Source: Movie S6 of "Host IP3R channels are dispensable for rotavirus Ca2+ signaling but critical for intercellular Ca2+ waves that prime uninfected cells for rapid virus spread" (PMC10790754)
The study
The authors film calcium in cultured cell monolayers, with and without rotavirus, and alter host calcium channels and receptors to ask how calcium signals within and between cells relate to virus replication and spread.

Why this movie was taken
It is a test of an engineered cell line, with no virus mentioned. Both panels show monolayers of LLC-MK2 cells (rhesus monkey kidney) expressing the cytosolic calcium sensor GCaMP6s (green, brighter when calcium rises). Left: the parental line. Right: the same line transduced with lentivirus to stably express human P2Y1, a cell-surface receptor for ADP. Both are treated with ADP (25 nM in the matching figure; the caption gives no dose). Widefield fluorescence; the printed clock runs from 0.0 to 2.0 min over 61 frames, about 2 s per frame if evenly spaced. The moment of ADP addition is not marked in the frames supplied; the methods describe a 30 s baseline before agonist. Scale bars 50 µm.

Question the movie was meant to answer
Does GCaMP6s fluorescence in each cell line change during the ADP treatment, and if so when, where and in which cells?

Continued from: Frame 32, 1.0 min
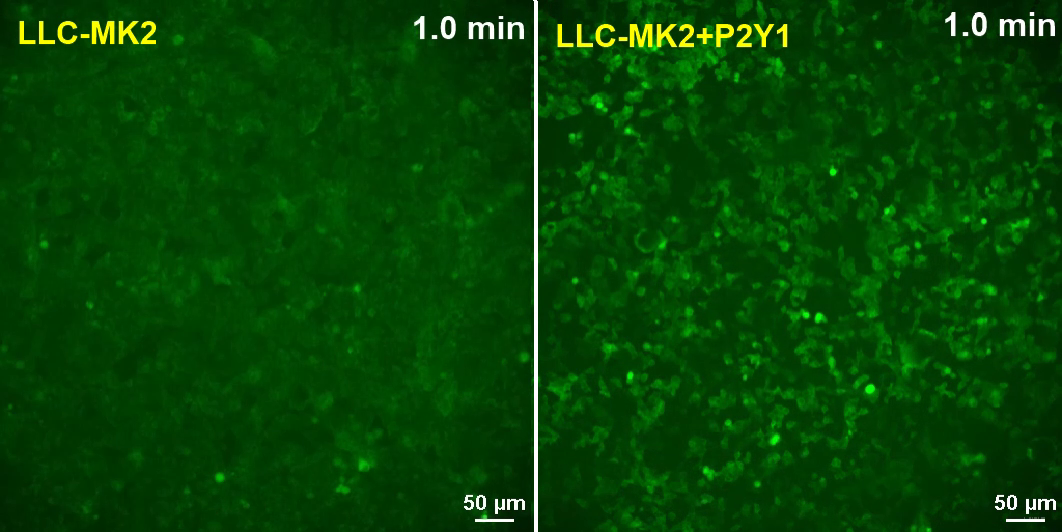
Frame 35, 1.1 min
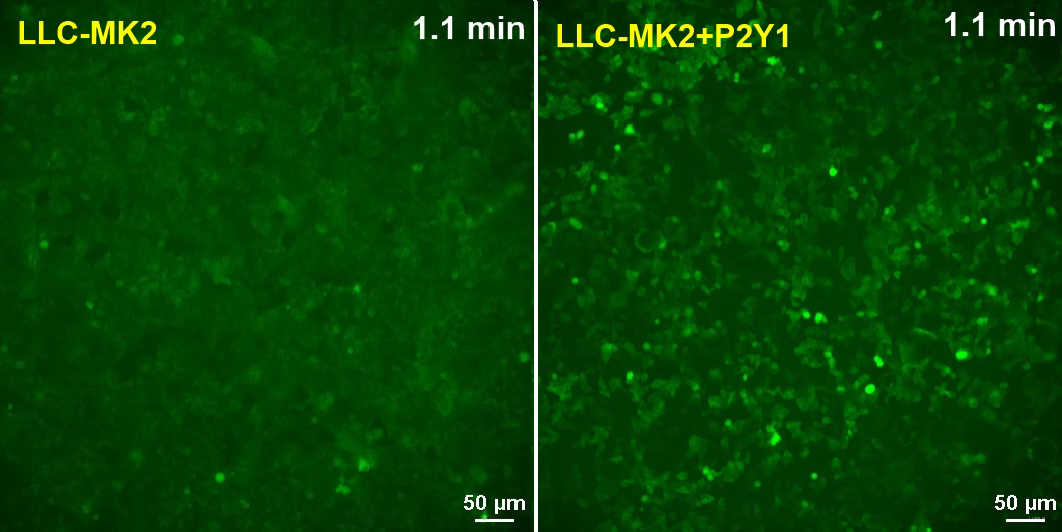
Individual cells in the P2Y1 line are now raising calcium again at scattered sites, while the sheet as a whole keeps clearing it. Over about 6 s they switch on one after another, at first mainly near the top and right margin and then also in the middle, lower right and upper left. Two touching compact cells above the brightest rounded cell fire in succession, one frame apart, about 30 s after their first response. Most flattened cells dim slightly meanwhile.

These cells are responding a second time: nearly all had risen with the first shared response and fallen well below half that peak before rising again. Late first responses therefore explain few of them. Probably ADP still drives some IP3 production, and stores that SERCA has partly refilled can release again, though calcium entry could contribute. The separate starting times suggest each cell follows its own cycle, and two rises in one cell are the start of an oscillation, but do not yet show how regular it is.

The new sites are far apart and no front links them, so relay is unlikely to explain most of them. Parental cells show no comparable events.

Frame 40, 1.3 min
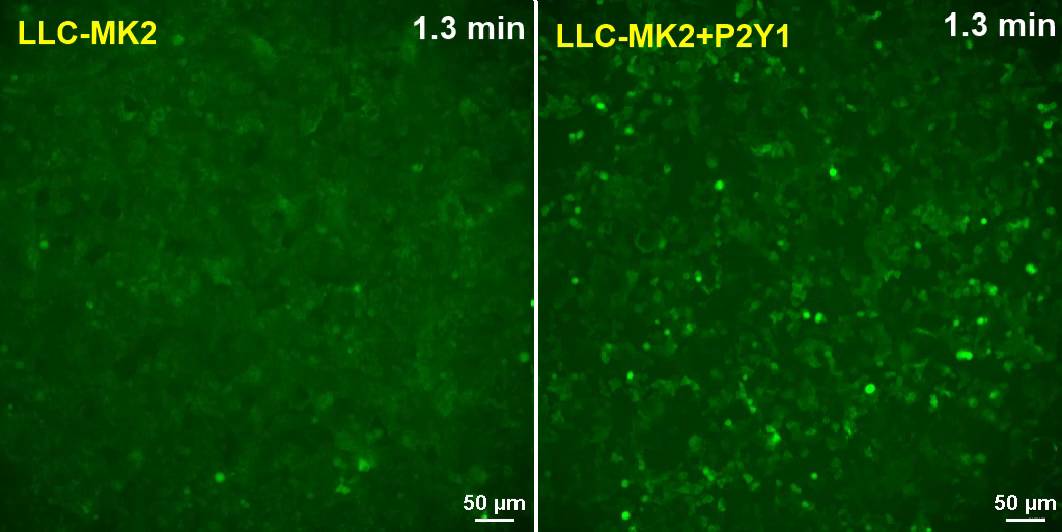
Secondary calcium rises continue in the P2Y1 line and now include flattened sheet cells, while most of the monolayer keeps clearing calcium. A compact cell beside a large dim area rises from a faint signal within about one frame near 1.2 min and holds it for several seconds. Some seconds later, a small cluster of adjoining flattened cells brightens, so damage to rounded cells cannot explain every late rise.

Other compact cells also rise, toward the right side and finally near the lower edge, while the touching pair above the brightest rounded cell, which fired at 1.1 min, fades. Essentially all of these cells had taken part in the first response and then recovered, so these are repeat signals rather than late first ones. The staggered turnover fits each cell refilling and releasing its stores on its own schedule under residual IP3, with calcium entry possible. The flattened cluster may share IP3 or calcium through gap junctions, or simply share receptor level; its signal does not spread onward.

Parental cells show no response. The spot that reappears against the divider behaves as a P2Y1 cell, bright in the first response and rising again now, and probably belongs to that image.

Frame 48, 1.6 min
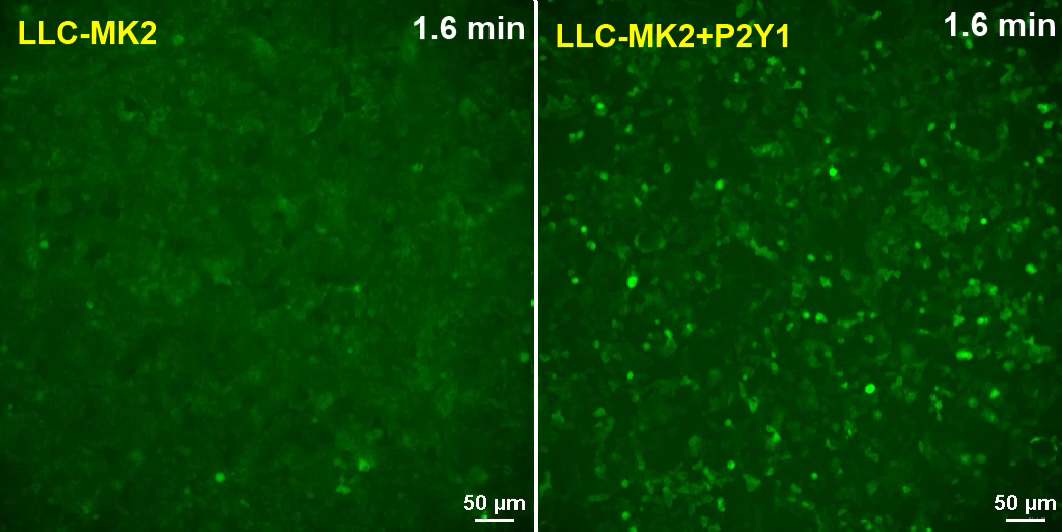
The P2Y1 line has moved from a shared recovery into asynchronous calcium signalling, with new rises now at least as conspicuous as the continuing decline. Over about 16 s, single cells switch on in turn: a compact cell above the bright central pair and an elongated cell to its left rise near 1.4 min, then a rounded cell at left goes from near darkness to one of the brightest in the field around 1.5 to 1.6 min. Meanwhile, a compact cell in the upper middle fades.

These are repeat signals. The rounded cell at left, for example, was strongly active in the first response, returned almost to rest by about 1.2 min and now nearly regains its first peak; essentially all the strong risers share this history. Residual IP3 acting on partly refilled stores remains the likeliest driver, with calcium entry possible. Dimness just before a rise therefore marks recovery, not a cell that had never responded.

A short chain of flattened cells in the upper middle lights up progressively over several seconds, then stops. This is the best hint so far of local coupling, through gap junctions or released ATP/ADP, though staggered independent firing could look the same. Parental cells show no response, about a minute after the P2Y1 response began.

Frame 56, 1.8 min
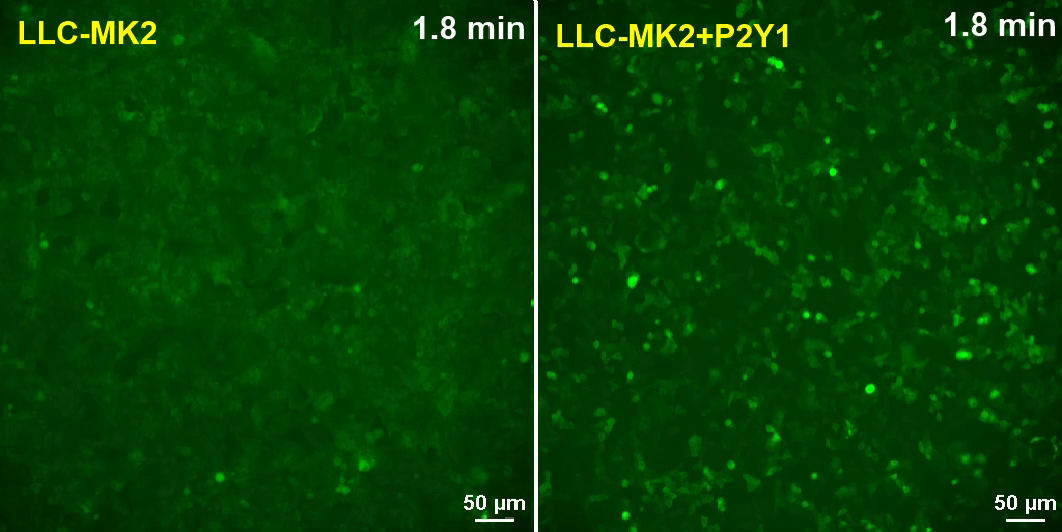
Individual cells in the P2Y1 line are still firing on separate schedules, and at least some are oscillating. Two touching compact cells above the brightest rounded cell jump from near background within the same frame at about 1.6 min, stay bright for a few seconds, then fall near baseline by about 1.8 min. This is their third transient: they also fired at the first response and at about 1.1 min, at intervals close to 30 s. In the first two, one cell led its partner by about one frame. They rise and fall in place, so drift is unlikely, and their repeated near-coincidence suggests local coupling or sister cells with matched cycles, but no neighbours follow.

Repeated release at regular intervals fits the known cycle of IP3-driven release and store refilling under continued receptor activation, although GCaMP6s cannot tell release from entry. The rapid fall also shows that the sensor can lose a bright signal here within a few seconds. This supports reading the earlier slow tail as genuinely prolonged calcium elevation, though clearance may differ between cells.

A spindle-shaped cell also rises and then partly fades, while a small flattened cluster at upper left and cells near the top edge brighten. Parental cells show no response.

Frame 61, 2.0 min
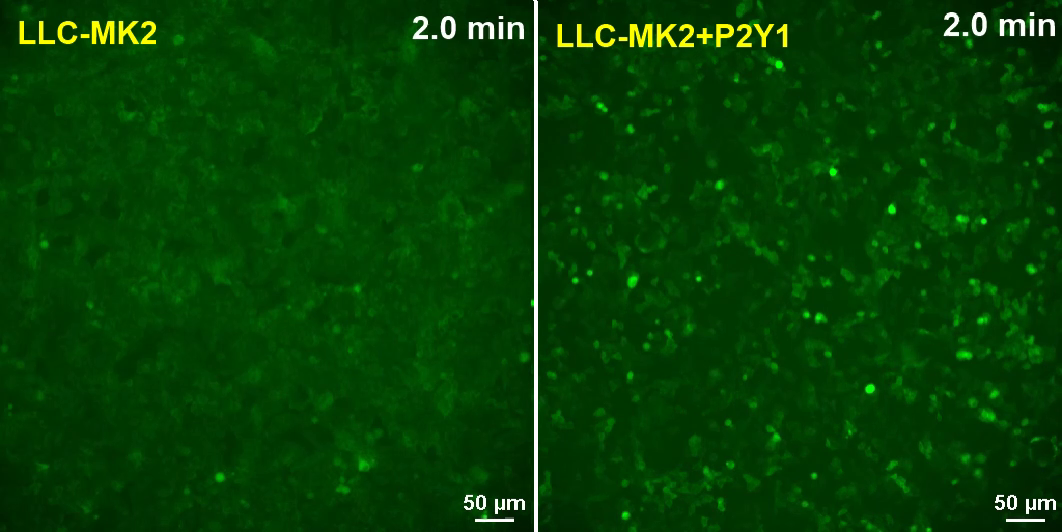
The P2Y1 line ends the movie still signalling asynchronously: over the last 10 s or so, scattered cells raise calcium while others clear it, and most of the sheet hardly changes. A compact cell in the upper right switches on from near background around 1.9 min and is among the brightest by 2.0 min. Just before this, a small cell right of the bright left-hand rounded cell rises and stays up. Meanwhile, one of two touching cells near the top fades while its partner stays bright, so even close contact does not force a shared time course.

These late risers had also responded in the first wave of activity, so they are firing again; roughly a quarter of the responders I can follow have now risen at least twice. Residual IP3 with partial store refilling remains the likeliest driver, and calcium entry is not excluded. About a third of responders remain clearly above their pre-ADP signal about 80 s after onset; the rest have largely recovered.

Parental cells still show no collective response. A single flattened cell near the margin of the sheet brightens in place at about 1.9 min, too late and too isolated to be a response like that of the P2Y1 line, but it suggests a parental cell can report a calcium rise. If both lines received the same ADP, added P2Y1 confers the sensitivity, through an early shared rise followed by independent local events.

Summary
Both LLC-MK2 monolayers hold low resting cytosolic calcium until about 0.6 min, apart from one brief local transient in the P2Y1 line near 0.1 to 0.3 min. Then hundreds of P2Y1 cells raise calcium within a few seconds, with no travelling front, and parental cells do not respond. From other work, ADP-bound P2Y1 acts through Gq, phospholipase C and IP3 to release ER calcium; GCaMP6s shows only the final rise. In the study's companion movie, ADP raises calcium in MA104 cells at about 34 s but not in MA104 cells lacking IP3 receptors, which supports this route and timing. Compact cells respond first, then flattened sheet cells fill in, with the peak near 0.7 min. The typical responder then loses half its signal in about 14 s, probably as SERCA and plasma-membrane pumps work against continuing release or entry; sensor lag is too short to explain this. From about 1.0 min, cells that had already responded rise again on separate schedules, continuing to 2.0 min, when about a third of responders remain clearly above rest. Residual IP3 acting on partly refilled stores probably drives these events. Some areas beside active cells respond weakly or not at all.

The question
GCaMP6s fluorescence changes strongly in the P2Y1 line and there is no recognisable collective response in the parental line. Comparing 0.0 with 0.6 min shows the field-wide but uneven onset; 0.8 min shows broad activity with early recovery; 1.1 and 2.0 min show the sheet dimmer while individual cells are bright. Both panels share a small, even lift in background at 0.5 min that is not shaped like cells, and spots against the divider in the parental panel follow the P2Y1 time course and probably belong to that image. One parental cell rises alone near 1.9 min, which suggests the sensor can work in that line. The movie answers clearly when, where and in which line. It only partly shows that ADP acting on P2Y1 is the cause: addition is unmarked, and there is no vehicle, P2Y1 antagonist or positive control in the whole parental sheet.

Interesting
First, repeated signalling is common. About a quarter of the P2Y1 cells I could follow rise at least twice, and a few three times; one touching pair fires at 0.6, 1.1 and 1.6 min, about every 30 s. This fits IP3-driven oscillation. I am confident of the repeats but less sure of the mechanism; longer single-cell traces, with and without external calcium or after ADP washout, would test it.

Second, silent areas persist beside active cells. They were already dimmer before ADP, so little sensor probably explains part of this, with receptor level an alternative. They do not show that the line cannot relay signals: in the companion movie of uninfected P2Y1 cells, large patches brighten together from one frame to the next, as expected of intercellular waves, and other work finds such waves are carried by ADP acting on P2Y1 (PMC7891116). ADP already in the bath may mask relay here. Staining P2Y1 after imaging, then adding ionomycin, would separate missing receptor from missing sensor.

Third, the touching pair fires nearly together three times, one cell leading by about 2 s at first and both rising in the same frame the third time, and a short chain brightens in sequence near 1.4 to 1.5 min. This could be limited coupling or sister-cell similarity; neighbouring cells in general are not clearly synchronised, so confidence is low. Gap-junction blockers, apyrase and uncaging IP3 in one cell would distinguish these.

